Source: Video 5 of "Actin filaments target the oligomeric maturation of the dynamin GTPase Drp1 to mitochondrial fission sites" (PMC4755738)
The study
The authors use live-cell microscopy of human U2OS cells, and purified proteins, to study how the dynamin-like GTPase Drp1 assembles on mitochondria and how this relates to mitochondrial fission. Drp1 is found in the cytosol and on the outer mitochondrial membrane, and can form oligomers.

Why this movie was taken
It gives a higher-resolution view (Airyscan) of Drp1 on mitochondria than the standard confocal movies. The cell is from a line stably expressing GFP-Drp1 with endogenous Drp1 partly suppressed by shRNA; roughly half of its Drp1 carries GFP. Green is GFP-Drp1; bright spots (puncta) probably represent oligomers. Red is mCherry-mito-7, a transiently expressed marker of the mitochondrial matrix; the outer membrane is not labelled. No drug treatment is stated. One merged panel shows a small area in a single z-plane in the dorsal region of the cell, one frame every 7 s, 00:00 to 04:54 (min:sec). Scale bar 1 µm.

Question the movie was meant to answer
How do Drp1 puncta behave over time, in number, size, brightness, shape and position relative to the mitochondrion?

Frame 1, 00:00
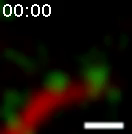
Drp1 cycles between the cytosol, where it is mostly dimers and small oligomers, and the outer mitochondrial membrane, where receptors such as Mff hold it. In other work, GTP-bound Drp1 oligomerizes into rings or spirals around the tubule, and GTP hydrolysis tightens them to drive fission. Many assemblies on mitochondria never lead to division, so the open question is how an oligomer grows: by adding subunits from the cytosol, by merging with neighbours, or both, and whether it stays put or moves along the membrane.

Here one mitochondrial tubule already carries several Drp1 assemblies. A compact, bright punctum sits against one flank partway along the matrix, and a second, with a diffuse extension away from the tubule, sits at the end where matrix signal fades. A smaller, dimmer punctum lies just beyond that end, and an elongated group borders the opposite, brighter stretch. The puncta mostly adjoin the matrix, as expected for a protein on the unlabelled outer membrane. Each spans about half a micron, near what blur allows, so ring structure cannot be judged. The matrix shows no break beneath the flank punctum; its fading end may be thinning or leaving the focal plane. Fainter Drp1 away from the matrix could be cytosolic oligomers or Drp1 on other membranes.

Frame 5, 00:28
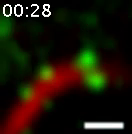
Drp1 is both accumulating and redistributing on this tubule within seconds. By 00:07 its few assemblies have become a cluster of at least five small puncta along the stretch where the matrix dims. By 00:14 broad patches lie along one flank, by 00:21 one intense punctum dominates with a fainter tail along the tubule, and by 00:28 two bright, touching puncta lie obliquely across it. Merging followed by splitting would fit this order, but identities cannot be followed securely at 7 s spacing. The Drp1 signal on the tubule roughly doubles while the nearby matrix keeps its brightness, more than the extra length of tubule in view explains. Merging alone cannot do that, so Drp1 was also recruited from the cytosol or moved round the tubule into this single plane.

Along the brighter stretch, the large flank punctum has been replaced by two smaller ones, with a faint third on the opposite side, so Drp1 there probably moved, came apart or left focus.

Faint matrix now continues beyond the bright pair, so the "end" described earlier is probably a thinner or out-of-focus stretch. This gives no evidence of fission: dim matrix already preceded the pair.

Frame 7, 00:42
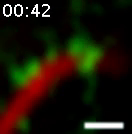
The Drp1 cluster where the matrix dims is remodelling without lasting growth. At 00:35 one of the touching assemblies was broader and intensely bright while its partner had dimmed, as if Drp1 had passed from one to the other, though cytosolic recruitment or a focus change fits too. By 00:42 that peak is lost: a dimmer patch remains on the flank, joined to a short bar of Drp1 lying across the tubule. Subunits may have dissociated after GTP hydrolysis or spread along the membrane, but tilting out of this single plane could also dim them.

The bar's orientation would suit an oligomer partly wrapping the tubule, but two blurred puncta could look the same. Dim matrix persists beyond it, so there is still no sign of new division.

Along the brighter stretch, Drp1 appeared as one main elongated punctum at 00:35 and now forms two touching ones on the same flank; whether these are the 00:28 pair drawn together or new arrivals cannot be told.

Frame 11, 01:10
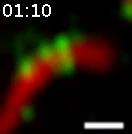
Drp1 is staying with one site on this mitochondrion while its assemblies keep rearranging there. The crosswise Drp1 group and the matrix beyond it shift together by roughly half a micron, so the Drp1 is probably carried with the moving tubule, as expected for membrane-bound oligomers. The far matrix brightens from 00:56, which favours the earlier dimness there being largely a focus effect, and it now shows a blunt end a little over 1 µm beyond the Drp1. The site therefore lies near a mitochondrial tip.

Within the group, separate puncta at 00:49 give way to a nearly continuous band along the flank and bend by 00:56. At 01:03 Drp1 is concentrated in one very bright, compact punctum with a weaker partner across the tubule. That would fit neighbouring oligomers coalescing, though cytosolic recruitment or focus could contribute. By 01:10 the peak has dimmed and Drp1 again forms a beaded row plus a crosswise bar.

The matrix beneath the Drp1 dips at 00:56 to about 60% of the dimmer neighbouring segment, then fills in to over 90% by 01:10. The bar at 01:10 covers continuous matrix rather than a gap, so the earlier dip was a reversible thinning or a focus change, not a step toward division.

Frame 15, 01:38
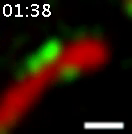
Drp1 at this site keeps gathering and spreading without dividing the mitochondrion. At 01:17 the beaded row and most of the crosswise bar give way to one round, intense punctum on the flank, with a faint partner opposite. Neighbouring puncta vanish as it appears, which favours local coalescence, but cytosolic recruitment could add to it, and saturated signal prevents an estimate of total Drp1. By 01:24 Drp1 forms a dimmer band along the flank with a clear punctum across the tubule, so the large assembly was short-lived, or it turned out of the plane. Two bright flank puncta follow at 01:31, and by 01:38 they nearly join lengthwise, perhaps approaching a merger.

The matrix runs continuously past the Drp1 throughout, keeping roughly three quarters or more of the dimmer segment's brightness and narrowing at most slightly (about 0.55 against 0.6 µm). Meanwhile the far segment brightens by about a third and rounds into a bulb at the tip, by swelling or by coming into focus, which makes the stretch beside Drp1 look thinner by contrast. Drp1 flanking both sides is evidently not sufficient for fission here.

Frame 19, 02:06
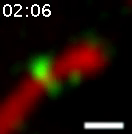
Two neighbouring Drp1 assemblies have probably merged at this site. The nearly joined flank pair becomes one broad, bright punctum between their former positions by 01:45, which supports the merger suspected earlier. The product shows no more signal than the pair did together, so nothing here requires extra Drp1 from the cytosol, although saturation hides some and loss of the dimmer partner from the plane would look similar. The product is round by 01:52 and remains intense at 01:59, partly over the tubule, so it outlasts the earlier, fleeting peaks. Drp1 farther back along the tubule has largely disappeared by now, leaving this site with nearly all of it.

Drp1 then appears on the opposite flank, and by 02:06 a dimmer bridge links it to the main punctum across the tubule. Partial wrapping would look like this, but two blurred oligomers could too.

The bright Drp1 covers the neck between two matrix segments, yet matrix signal there stays near 80% of the dimmer segment from 01:45 to 02:06. Merging has therefore not been followed by visible tightening. The far segment is now clearly brighter than the near one, so much of the apparent step at the neck comes from that contrast.

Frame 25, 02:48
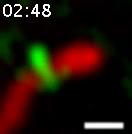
Drp1 at the neck has reorganised from a compact mass into a bar spanning the tubule, and the matrix beneath it dips most deeply just as the bar is longest. At 02:13 the main punctum and two dimmer opposite-flank puncta are nearly separate. By 02:20 Drp1 forms a broad flank patch with a weak extension, and by 02:27 one large, intense, round assembly with only a faint remnant opposite. Coalescence would explain this, though cytosolic recruitment could contribute. By 02:34 it becomes two joined lobes across the tubule, and the Drp1 signal falls by about a third in those 7 s. Spreading around the membrane would not by itself remove signal from view, so subunits probably left or part of the oligomer turned out of the plane. The signal recovers as the lobes lengthen into a bar by 02:48.

The bar exceeds the adjoining matrix width and projects past one flank, so it does not look like a tightly closed collar. Matrix at the neck holds at 70 to 80% of the dimmer segment through 02:41 and then drops to about 55% at 02:48, without a clearly sharper bend. A brief constriction would fit, as would local tilting out of focus. Substantial matrix signal remains and the outer membrane is unseen, so fission is not shown.

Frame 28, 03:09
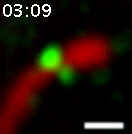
Drp1 at the neck has drawn back from a spanning bar into one dominant flank assembly, and the matrix there has recovered. By 02:55 the bar is a compact punctum with a dim tail on the opposite flank, and about a third of the Drp1 signal is gone, so the bar did not simply gather onto one side: subunits dissociated or left the plane. By 03:02 the punctum is larger and round while the opposite Drp1 has nearly faded. At 03:09 a distinct punctum reappears opposite while the main one stays bright. Simple transfer back would have dimmed the main assembly, so recruitment, arrival along the membrane or return into focus is more likely. The total climbs back past its 02:55 level even though saturation hides part of it.

Matrix at the neck rises from about 55% of the dimmer segment at 02:48 to nearly 80% by 03:02 and 03:09. The deep dip at 02:48 was therefore reversible, whether from bending, tilt or constriction that relaxed, and it was not a finished division. The segments move together, so they remain joined or closely tethered.

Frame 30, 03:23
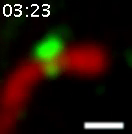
Drp1 is holding a two-sided arrangement at the neck, with most of it on the outer side of the bend and a smaller assembly on the inner side. The opposite-flank punctum that reappeared at 03:09 persists through 03:16 and 03:23, though dimming, so it was not a one-frame flicker. It now overlaps the matrix neck, so it probably moved with or around the tubule as the tubule bent. The main assembly acquires a dim extension toward the far segment by 03:16 and is lengthened along the flank by 03:23. Added subunits, a neighbouring oligomer joining it, or a round mass turning into side view would all fit; saturation prevents a choice.

The far segment swings by 03:23, sharpening the kink. The matrix does not part as it bends: its signal at the neck is about 70% of the dimmer segment at 03:16 and nearer 80% at 03:23. The tubule is flexing at the Drp1 site without losing continuity, and division is not shown.

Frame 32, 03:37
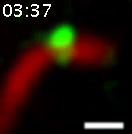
Drp1 remains on both flanks of the neck, and its main assembly lengthens along the outer flank before compacting again. At 03:30 the bright mass is drawn out beside the near segment and neck, while the inner punctum stands clear of it, with matrix visible between them. By 03:37 the main mass is short and round, nearer the far segment, leaving only faint Drp1 along the near segment's outer flank. The oligomer may have been pulled together from two abutting ones, shed subunits at its trailing edge, or rotated in this single plane.

Main assembly, inner Drp1 and neck all shift by about 0.4 µm, so the Drp1 is mostly being carried by the moving tubule. The inner Drp1 now forms a dim wedge joined to the main mass across the neck, as partial wrapping would look.

The matrix seen between the two assemblies looks like a thread mainly because Drp1 covers its edges. The matrix itself is continuous, at about 70% of the dimmer segment's brightness at 03:30 and 80% at 03:37, and only slightly narrower than the tubule beside it. This prolonged Drp1 occupancy has not visibly completed division.

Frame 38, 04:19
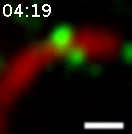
Drp1 keeps its two-sided hold on the neck, while smaller assemblies come and go around a persistent main one. The main punctum is compact at 03:51, then gains a neighbour on the outer flank toward the far segment at 03:58. This becomes a dim extension by 04:05 and is gone by 04:12, leaving one round mass. That order suits a merger, but dissociation or loss of focus would also fit, since the main mass does not clearly grow and its signal is saturated.

The inner punctum nearly doubles its signal by 04:05, while the outer assembly and its extension brighten too. Drp1 passing from one side to the other would not raise both, so recruitment or Drp1 coming into focus is more likely. By 04:12 the two are joined as a bar across the neck, and by 04:19 this resolves into two puncta set obliquely, the main one smaller.

The tubule flexes, but the matrix at the neck stays near 75 to 80% of the dimmer segment from 03:44 to 04:19, so the oblique arrangement reflects shifting or twisting rather than progressive constriction. Division is still not shown. A bright punctum appearing beyond the far tip is probably a separate Drp1 oligomer that moved into view.

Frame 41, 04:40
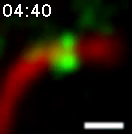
Drp1 now sits squarely across the neck, and its larger share switches flank. At 04:26 both puncta are bright and directly opposite each other, with matrix passing between them. A single-plane section through a collar would look like this, but so would two separate oligomers. By 04:33 the outer assembly dims and trails away from the tubule while the inner one overlaps the matrix. By 04:40 the inner is dominant, joined by a bridge to a smaller outer one. Movement around the tubule, exchange with the cytosol or rotation could cause this; saturation rules out a balance.

The puncta centres draw from about 0.6 to 0.5 µm apart, but they were already that close at 03:09 and 04:12 and then moved apart, so this is fluctuation rather than clear tightening. The tubule straightens by 04:26, so the shifted far segment at 04:19 was mostly bending. The matrix agrees: beneath the Drp1 it holds near 80% of the dimmer far segment through 04:40, and the dark line beside the bar is where Drp1 covers continuous matrix. No separation is visible. Diffuse Drp1 along the near segment's outer flank may be smaller oligomers arriving or leaving.

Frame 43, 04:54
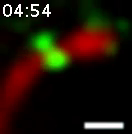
Drp1 ends the movie still straddling the neck, as two bright puncta joined by a narrow bridge. The smaller outer assembly regains brightness by 04:47 just as the diffuse Drp1 along the near segment's outer flank disappears. Small oligomers gathering into it could explain part of this, but the diffuse patch held much less signal than the outer assembly gained, so cytosolic recruitment or focus probably added the rest. Drp1 at the site is brighter at 04:47 than at any earlier time, even with part of it saturated. The bar turns with the kinking tubule and stays crosswise to it, which supports Drp1 attached at one site rather than drifting past. The puncta centres remain about 0.5 µm apart, so no further tightening is visible.

The far segment brightens as it swings back into the plane. Both matrix segments taper toward the Drp1, where matrix signal is about 70% of the dimmer segment, a shallow dip with no break. That suits a modestly constricted neck, although a cut narrower than the blur, with apposed ends, cannot be excluded. Over nearly five minutes, Drp1 assemblies repeatedly appeared to merge, spread and change sides here without demonstrable fission. Dim Drp1 at the far tip is probably separate.

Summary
Drp1 exchanges between the cytosol and the outer mitochondrial membrane, where receptors hold it and it assembles into oligomers. In other work, GTP-driven rings or spirals of Drp1 constrict mitochondria. Here several modest assemblies border one tubule at 00:00. Over the first half minute their signal roughly doubles and they gather around one stretch, passing through beaded rows, crosswise bars and brief compact peaks (01:03, 01:17). Two flank puncta nearly join at 01:38 and give way to one broad assembly by 01:45, probably a merger, which lasts longer than earlier peaks. By then most Drp1 elsewhere on the tubule has gone. The site lies 1.1 to 1.7 µm from the blunt mitochondrial tip and moves with the tubule. Drp1 there spans the tubule as a bar at 02:48, gathers mostly on the outer flank by 03:37, and ends as two bright, bridged puncta at 04:54. The matrix beneath it stays continuous. From 01:03 it keeps about 70 to 90% of the dimmer neighbouring segment's brightness, except for one reversible dip to 55% at 02:48. A lasting Drp1 assembly was therefore not visibly sufficient for division within this period.

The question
The movie answers partly. Number falls: scattered puncta and a beaded row (01:10) give way to one or two linked assemblies at a single site, whose share of the tubule's Drp1 rises from about two thirds in the first 90 s to over nine tenths after 01:45. Brightness near the site roughly doubles from the first minute to the last, a minimum because of saturation, while the matrix does not brighten to match. It also swings by about a third within 7 s. Shape alternates between round, elongated and crosswise. Position changes between and along flanks, while Drp1 stays near one matrix site. The sequence 01:38–01:45 best supports merging; 01:10–01:17 suggests it. Merging alone cannot raise the total, so Drp1 must also enter this plane by recruitment, by sliding around the tubule or by focus; 7 s gaps and a single plane leave these open. Ring closure cannot be seen, and constriction or fission is unproven.

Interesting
Drp1 occupies one neck for about three minutes without demonstrable fission. It may lack a trigger or a closed collar: the 02:48 bar projects past one flank. The tag could also matter, since GFP-Drp1 without native Drp1 forms oligomers that resist disassembly [PMC7479153]. Persistence is fairly certain; the cause is a guess. Volumetric imaging with outer-membrane, ER and actin markers, plus matrix photobleaching to test continuity, would help.

The tubule flexes where Drp1 sits, bending at 03:23 to 03:37 and straightening by 04:26. Drp1 may soften the membrane, or it may settle at an existing hinge or narrowing; elsewhere Drp1 stalls at preconstricted sites [PMC13364638]. The association is clear in this one tubule, causation is not. Curvature could be tracked in many cells before and after Drp1 arrival, and after Drp1 depletion.

Drp1's larger share changes from the outer flank (03:37) to the inner (04:40). Oligomers may slide around the tubule, as in the helical paths reported for Drp1 elsewhere [PMC13364638], or each side may exchange with the cytosol. Confidence is low to moderate, because tubule rotation could mimic this. Photoconverting one punctum during fast 3D imaging, with normal or GTPase-defective Drp1, would distinguish these.

